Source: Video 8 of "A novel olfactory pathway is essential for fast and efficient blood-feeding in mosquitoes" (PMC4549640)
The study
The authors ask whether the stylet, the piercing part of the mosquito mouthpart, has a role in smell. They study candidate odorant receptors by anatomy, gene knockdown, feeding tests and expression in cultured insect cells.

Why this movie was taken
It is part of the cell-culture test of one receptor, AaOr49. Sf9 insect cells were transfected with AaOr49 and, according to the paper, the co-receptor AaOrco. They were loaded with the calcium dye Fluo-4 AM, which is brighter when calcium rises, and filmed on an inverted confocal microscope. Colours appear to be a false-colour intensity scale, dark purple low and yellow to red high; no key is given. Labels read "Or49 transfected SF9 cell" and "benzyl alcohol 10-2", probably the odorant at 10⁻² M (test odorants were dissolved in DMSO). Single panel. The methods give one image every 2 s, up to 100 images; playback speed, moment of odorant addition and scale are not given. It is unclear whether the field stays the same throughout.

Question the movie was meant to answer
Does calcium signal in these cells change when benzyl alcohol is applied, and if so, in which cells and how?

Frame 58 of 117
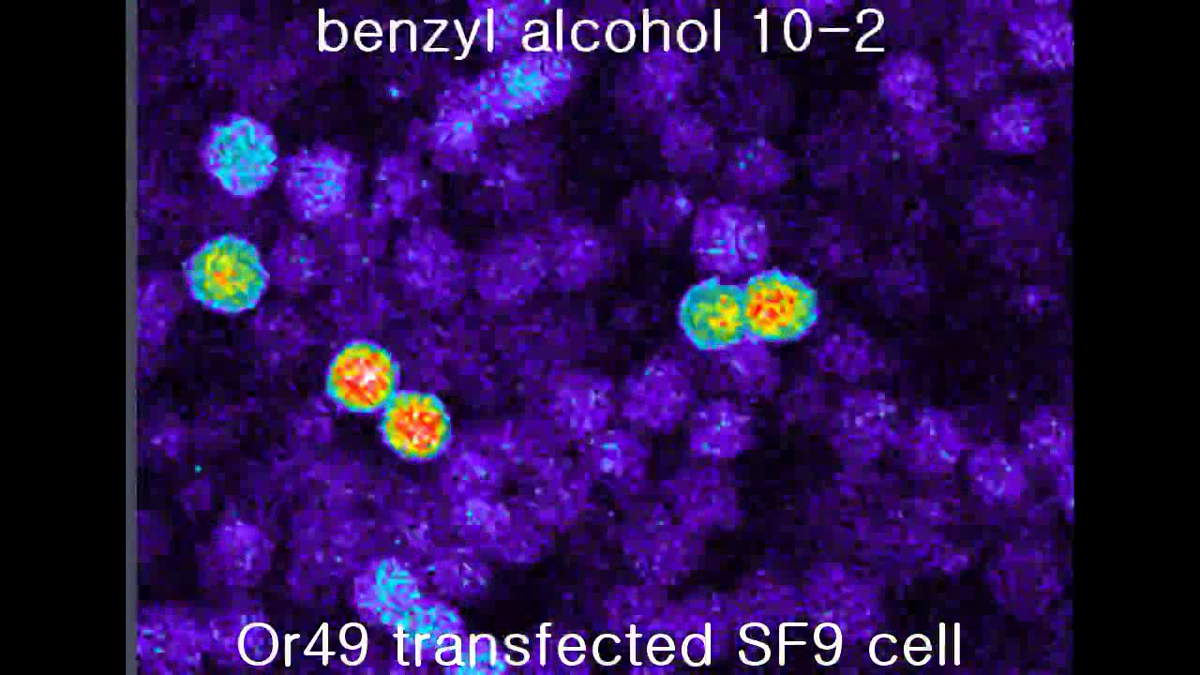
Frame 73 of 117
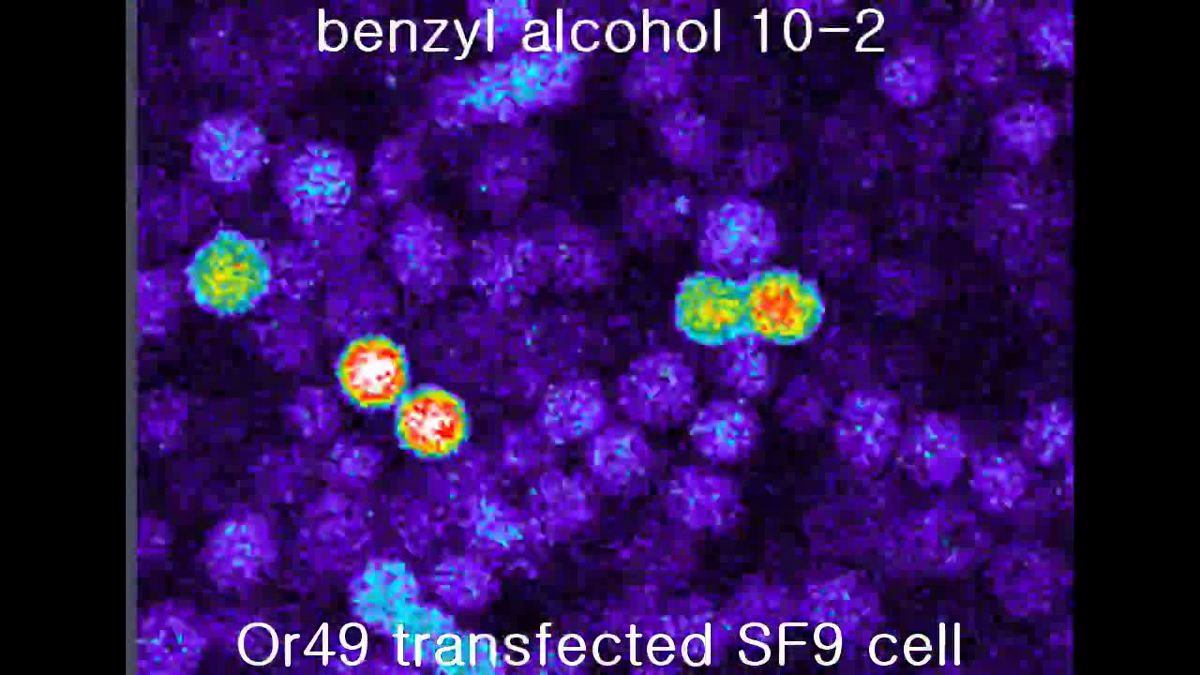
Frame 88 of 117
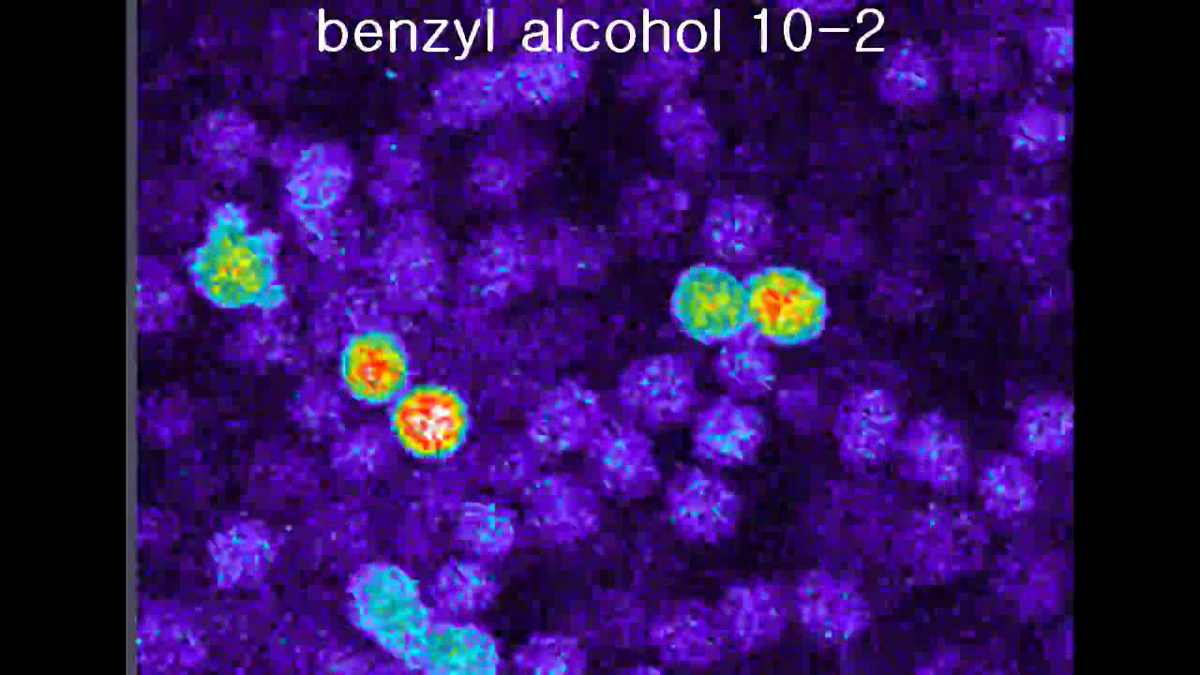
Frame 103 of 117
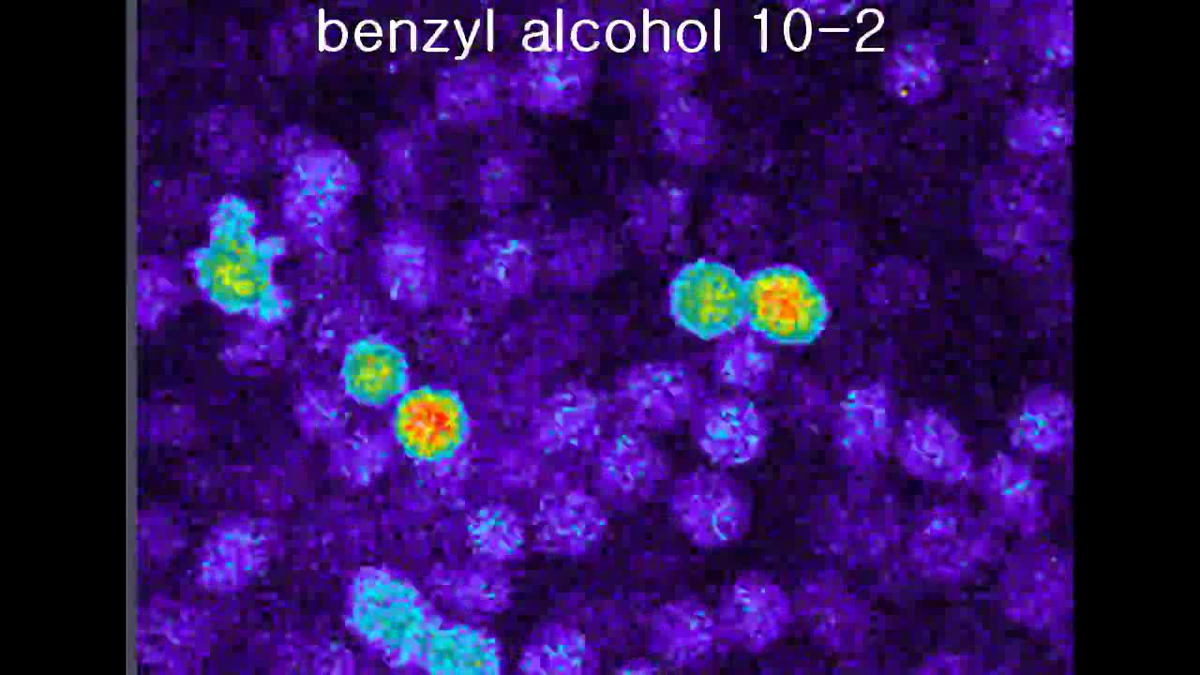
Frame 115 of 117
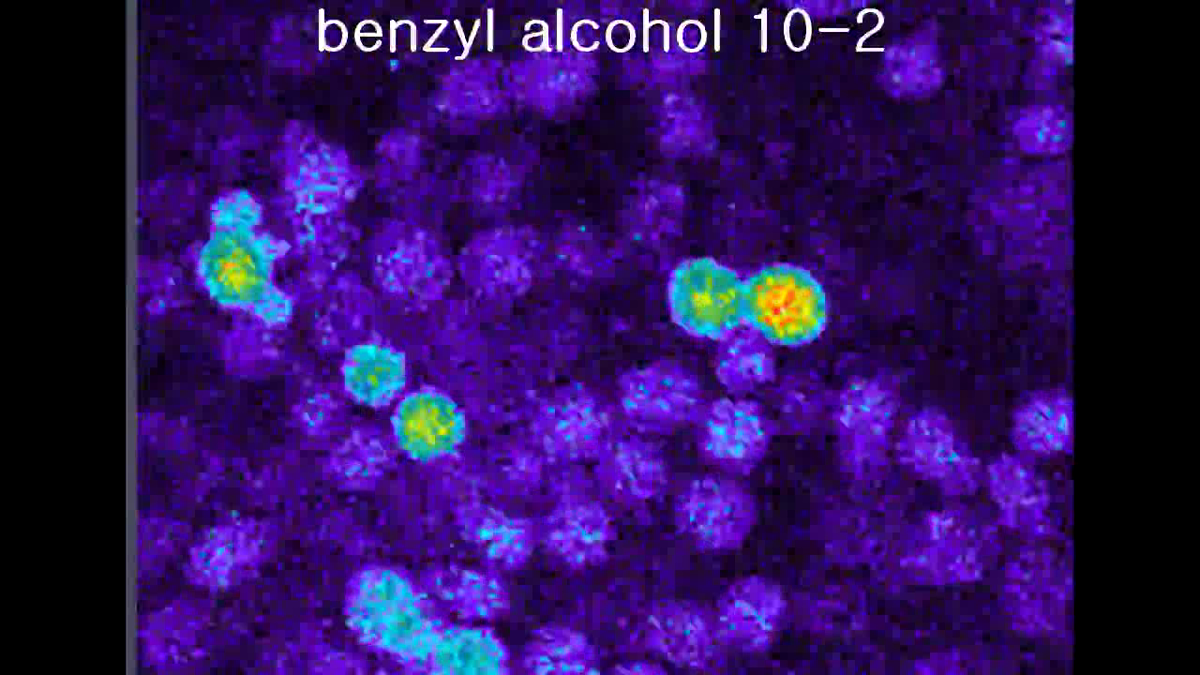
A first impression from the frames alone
The two partners follow the same rise and fall, with one cell lagging. Frames: the upper cell nears the display ceiling first (about 58-62) and the lower follows (about 69-73). The upper cell falls from about 82 and the lower only from about 101-103. The lag looks longer on the way down than on the way up. Inference: a similar programme runs in each cell with its own delay, which fits a threshold or store-emptying process, or progressive membrane failure. Odorant dilution in the bath should end both responses together, so it fits poorly. Both signals clip at the ceiling, which limits the timing.

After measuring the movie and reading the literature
Paired cells brighten together, then fade one after another
Two touching insect cells given benzyl alcohol brighten almost together but fade about five images apart, and in both the surrounding fluid brightens just as that cell starts to fade, which suggests, without proving, that each cell's membrane fails and spills dye at its own moment.

The tests that would prove membrane failure (dead-cell dye, transmitted light, calcium-free medium, untransfected-cell movie, unclipped data) do not exist here. The account below is inference from one pair of cells.

The first reader saw two touching cells follow one rise and fall, the lower lagging. Half of that stands. The file holds about 40 distinct images, one per three frames. On the rise the cells are synchronous: half-rise falls at frames 54.4 and 54.8, and the best-scaled fit has zero lag. The upper reaches the colour ceiling first mainly because it starts brighter and climbs higher. On the fall the lag is real and lies below the ceiling: equal levels are crossed 14-17 frames apart, about five images.

The decline is best judged outside the cells. Beyond each cell's edge, brightness steps up as that cell starts to fade: at frames 79-82 for the upper, at 100 for the lower. This holds in 2 of 2 falling cells of the pair, weakens with distance, and is small around the intact right-hand pair. The upper also ends below its pre-odour level, and a neighbour grows protrusions. Calcium recovery alone would not light the fluid outside. So I favour dye escape through a failing membrane, at about 65%.

Several measurements weaken this. The outside was already brightening slowly before either fall. The lower cell does not go below its own baseline before the movie ends. Edge sharpness had fallen earlier in both cells, so a focus change is not fully excluded. Another cell, upper left, fades earlier and was not measured.

Other movies give mixed support. In the 2-ethyl-1-hexanol movie one cell falls well below its start while its surroundings brighten and clear, but the haze begins earlier and is partly general. In the cyclohexanol movie one weak responder fades with almost no outside signal, while the bright pair holds. In the 1-octen-3-ol movie nothing falls. Across all movies the sharp halo is found in 2 of 4 measured falling cells, both in this pair; the staggered fall of a responding pair is not repeated.

The paper shows the rise as stills and bars. Untransfected cells respond little to benzyl alcohol, which supports receptor dependence of the scored rise and speaks against pure toxicity. The fall is in none of the passages or figures I opened. A similar Sf9 study checks^-6 M a high dose. Calcium rise and membrane rupture are well known in injured cells. What remains is one instance, useful as an assay caution.

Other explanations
1. Calcium recovery (pump-out, store emptying, desensitisation) with a cell-specific delay: about 18%. For: similar fall shapes; the lower cell never goes below baseline; the Video 6 fade has almost no halo. Against: recovery alone puts no light outside the cell and does not explain the upper cell ending below baseline.
2. Focus change: about 8%. For: edge sharpness of both cells fell over frames 30-60, and the field moves at 25-31. Against: no further clear loss of sharpness at either fall (upper 0.072 at frame 76, 0.059 at 82-88, 0.075 at 94; lower 0.049 at 97, 0.054 at 103), the partner stays bright, and the step reaches beyond 70 px. A z-stack is not available.
3. Bleaching: about 2%. Other bright cells persist and onsets are abrupt.
4. Odorant dilution or washout: about 3%. It should end both together.
5. Clipping or codec: excluded for the fall lag, measured below the ceiling; with the higher start it explains most of the apparent lag on the way up.
6. Dye passing to the partner: not supported; the lower does not jump when the upper fades.
The rest, about 4%, is unassigned.

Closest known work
Nearest by assay, opened: PMC6001824, bee odorant receptors in Fluo-4-loaded Sf9 cells; it checks^-6 M a high concentration, 10,000 times below 10^-2 M, and uses a plate reader, so single-cell loss would not show.
Nearest by process, opened: PMC5746548, defines necrosis as abrupt membrane rupture with release of contents and shows glutamate release on mechanical rupture; PMC10380776, calcium overload drives plasma-membrane rupture in acinar cells over about 10 h.
PMC4549640 (source, opened): shows the rise only.
Abstracts only: PMC7247012 (Fluo-4 reports calcium entry through permeabilised membranes), PMC3513597 (swelling, blebbing, rupture in necrosis), PMC6215193 (pore-forming toxins, calcium rise and death), PMC10547480 (benzyl alcohol as a membrane fluidiser in mycobacteria).
What is left as new: only the instance, two touching cells in this odorant assay that fade at separate times with a local halo each. My searches found no report of dye leakage in an Sf9 odorant-receptor assay; the search was limited to titles and abstracts.

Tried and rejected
A true lag on the rise: rejected (zero-lag fit). Cell shrinkage as a sign of failure: the upper half-height radius falls from 32.0 to about 29.5 px, but depends on uncalibrated colour; not used. First halo measure: its ring followed the steepest edge, which jumped inward for the lower cell; replaced by fixed radii. A dip and recovery in Video 6 was a tracker jump; at fixed position the cell fades and does not recover in the measured frames. A check returned nothing and was rerun as a check. In Video 7 the 60-70 px ring includes part of the irregular cell, so 70-85 px was used. Not done: the fading upper-left cell of the main movie, which would have been a third test of the halo.

